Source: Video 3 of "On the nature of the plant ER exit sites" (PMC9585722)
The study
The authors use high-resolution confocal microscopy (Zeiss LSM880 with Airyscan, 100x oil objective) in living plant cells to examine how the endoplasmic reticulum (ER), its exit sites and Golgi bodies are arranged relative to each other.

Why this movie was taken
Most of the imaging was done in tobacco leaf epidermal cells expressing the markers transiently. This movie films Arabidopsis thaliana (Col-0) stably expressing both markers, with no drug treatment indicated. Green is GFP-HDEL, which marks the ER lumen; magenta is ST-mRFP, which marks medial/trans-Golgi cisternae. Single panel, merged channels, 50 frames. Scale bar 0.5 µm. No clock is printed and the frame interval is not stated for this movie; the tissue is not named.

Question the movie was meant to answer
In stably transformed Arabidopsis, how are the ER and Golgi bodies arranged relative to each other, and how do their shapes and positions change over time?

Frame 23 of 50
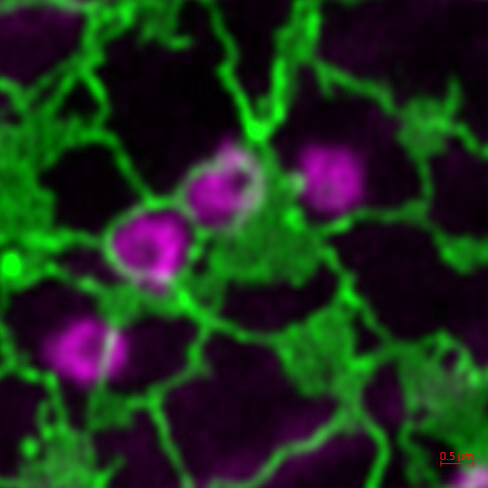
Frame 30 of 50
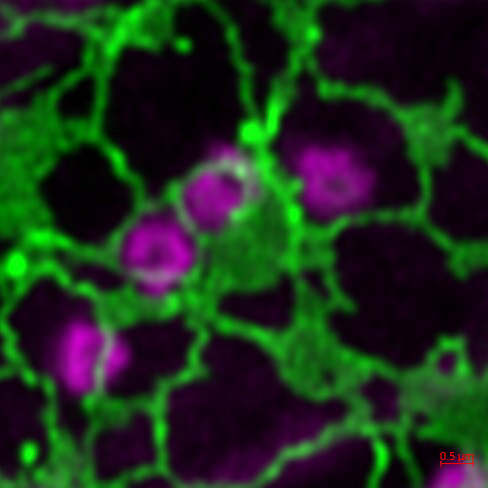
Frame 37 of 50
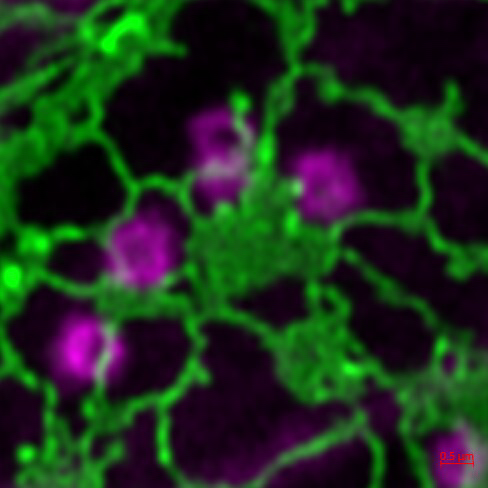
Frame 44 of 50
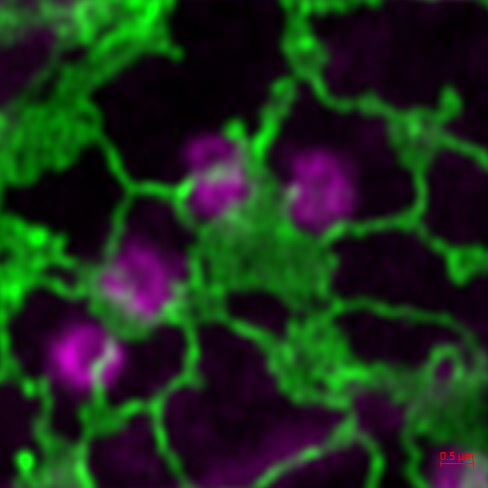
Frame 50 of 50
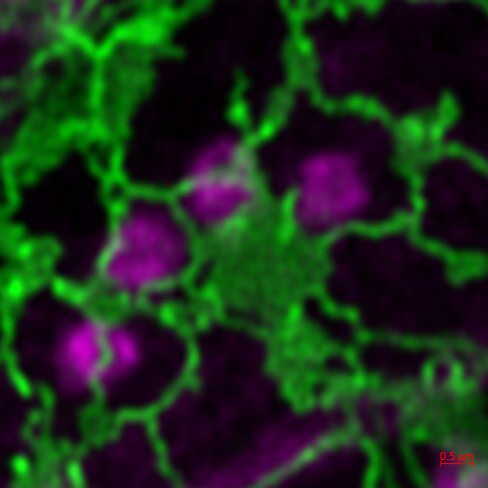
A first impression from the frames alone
Golgi margin and bulb-tipped ER tubule advance and retreat together, then uncouple. Seen: between frames 31 and 33 the GFP-HDEL bulb leaves the junction as a free tip, and the central stack's leading margin goes with it. Both stay forward to about frame 41 and have retreated by 44-47. At 48-50 a thin ER process reaches past the stack without it. The crossing strand hardly moves, so bulk ER drift is a poor explanation. Established: plant ER can follow an optically pulled Golgi. Inference: a local attachment bears load for a while and then slips, releases or lies nearer the tubule base. A spontaneous hold-and-release cycle without drugs or tweezers would be useful evidence on how the tether behaves. This is one event in one plane.

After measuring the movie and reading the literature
One Golgi stack and ER tip move together
In one event in one Arabidopsis cell, a Golgi stack moves out and back while the knob-like tip of one ER tubule stays close to its front edge, which fits the known physical link between the two but does not prove attachment or show how it lets go.

What is missing comes first. This is one event, one stack, one cell and one plane. There is no actin marker, volume, tether mutant or set of matched free ER tips, so attachment and its direction are untested.

What is seen is a Golgi stack that sits in a ring of ER until frame 31, moves up across it by 34-35, and returns by about 46. The knob at the end of a fine ER tubule, which runs along the stack's right edge, goes out and comes back with it. The knob travels 0.99 µm and the leading margin 0.84 µm, with a gap of 124 ± 64 nm. Their steps correlate at 0.89, and at 0.76 on the return leg. The crossing strand moves 0.15 µm, and neither it nor the neighbouring stack follows step by step.

Several measurements go the other way. Sideways, knob and stack do not agree over 31-47 (step r 0.27, p 0.14). Frames 36-42 alone give p 0.06. Strand and neighbour share a slow drift with the knob, which inflates the 0.98 position correlation, and the permutation p values ignore autocorrelation. In the automatic control, 0 of 307 spot-stack pairs in this movie and 1 of 310 in Video_1 exceed 0.6, but only 19 and 28 of these lie within 70 px. The target reaches 0.63-0.73 by hand, and the automatic linker lost it.

The first reading needs correcting. The whole stack moves, not only its margin, and there is no plateau to frame 41. The uncoupling at 48-50 is not established: the knob becomes two spots, one still at the margin, plus a new process.

Local attachment is the best explanation, at about 55%. Optical tweezers have shown ER tips following Golgi bodies in Arabidopsis, with breaking and re-forming links (PMC5853478). A shared actin path, at about a third, is not excluded. The knob lies in front in 22 of 23 frames, so the ER may lead, but the zero lag does not decide. Load bearing and slipping are inference.

The source paper shows this field as a still in Fig 5B and suggests such tubules stabilise a dynamic link; this excursion is not described in the passages read. Capture and release is known for ER exit sites (PMC7322076). No clear repeat was found in 0 of 2 other movies, one of which was too short to test. What remains new is one spontaneous, untrapped example with the tip in front, useful as a lead but not as evidence of how the tether behaves.

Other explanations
1. Tip and stack carried by the same actin cable or local flow without attachment: about 33%. FOR: the path lies near where an ER tubule ran in 28-31; weak lateral agreement. AGAINST: strand and neighbour do not follow; the gap survives reversals. Needs an actin marker; not excluded.
2. ER tip leads the stack (a direction within attachment, not a separate share). FOR: bulb ahead in 22 of 23 frames, slope 0.85. AGAINST: zero lag; slope is lowered by tracking noise. Unresolved.
3. Focus, tilt or drift: about 7%. FOR: one plane, stack lengthens and fades. AGAINST: nearby structures stay in place; stack area stays 3,561-4,916 px. Needs volumes.
4. Chance or hand-picking of peaks: about 5%. The bulb is unmistakable only in 32-41.
5. Frames 48-50 only: a new, fused or out-of-plane tubule instead of release, about 60% (remainder undecided). FOR: two spots plus a process at 48. AGAINST: a bulb-like spot at 50.

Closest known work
Nearest: PMC5853478 (Osterrieder 2017, opened). Same markers and species: ER tips follow trapped Golgi bodies with overlaying tracks in controls; ER-Golgi connection lost in 3 of 45 control and 16 of 53 AtCASP-ΔCC trapping events, with reattachment in mutants. Left as new: one untrapped, undrugged event with the tip in front of the stack and tracked out and back.
PMC7322076 (Takagi 2020, opened): spontaneous capture and release of ER exit sites by Golgi stacks; follows COPII puncta, not HDEL tubule tips.
PMC4809892 (review, opened): summarises 2009 trapping work; the original was not opened.
PMC4033215 (opened): myosin XI and ER remodelling; raises whether ER and Golgi dynamics are coordinated; no tip-stack tracking seen in the passages read.
PMC9585722: source paper.

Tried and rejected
Bulk ER drift: unlikely, no step correlation with strand or neighbour, though both share a slow trend with the bulb. Repeated frames: none. Red bleed-through at the bulb: not supported. Leader or follower by lag: no result; frame interval not stated, so no speed given. Automatic linking of the target failed at jumps of 21-24 px per frame. Matched control of other free tips: not done. First script failed on import. Searches found no direct report of spontaneous tip-stack co-movement, but cover openly licensed titles and abstracts only.

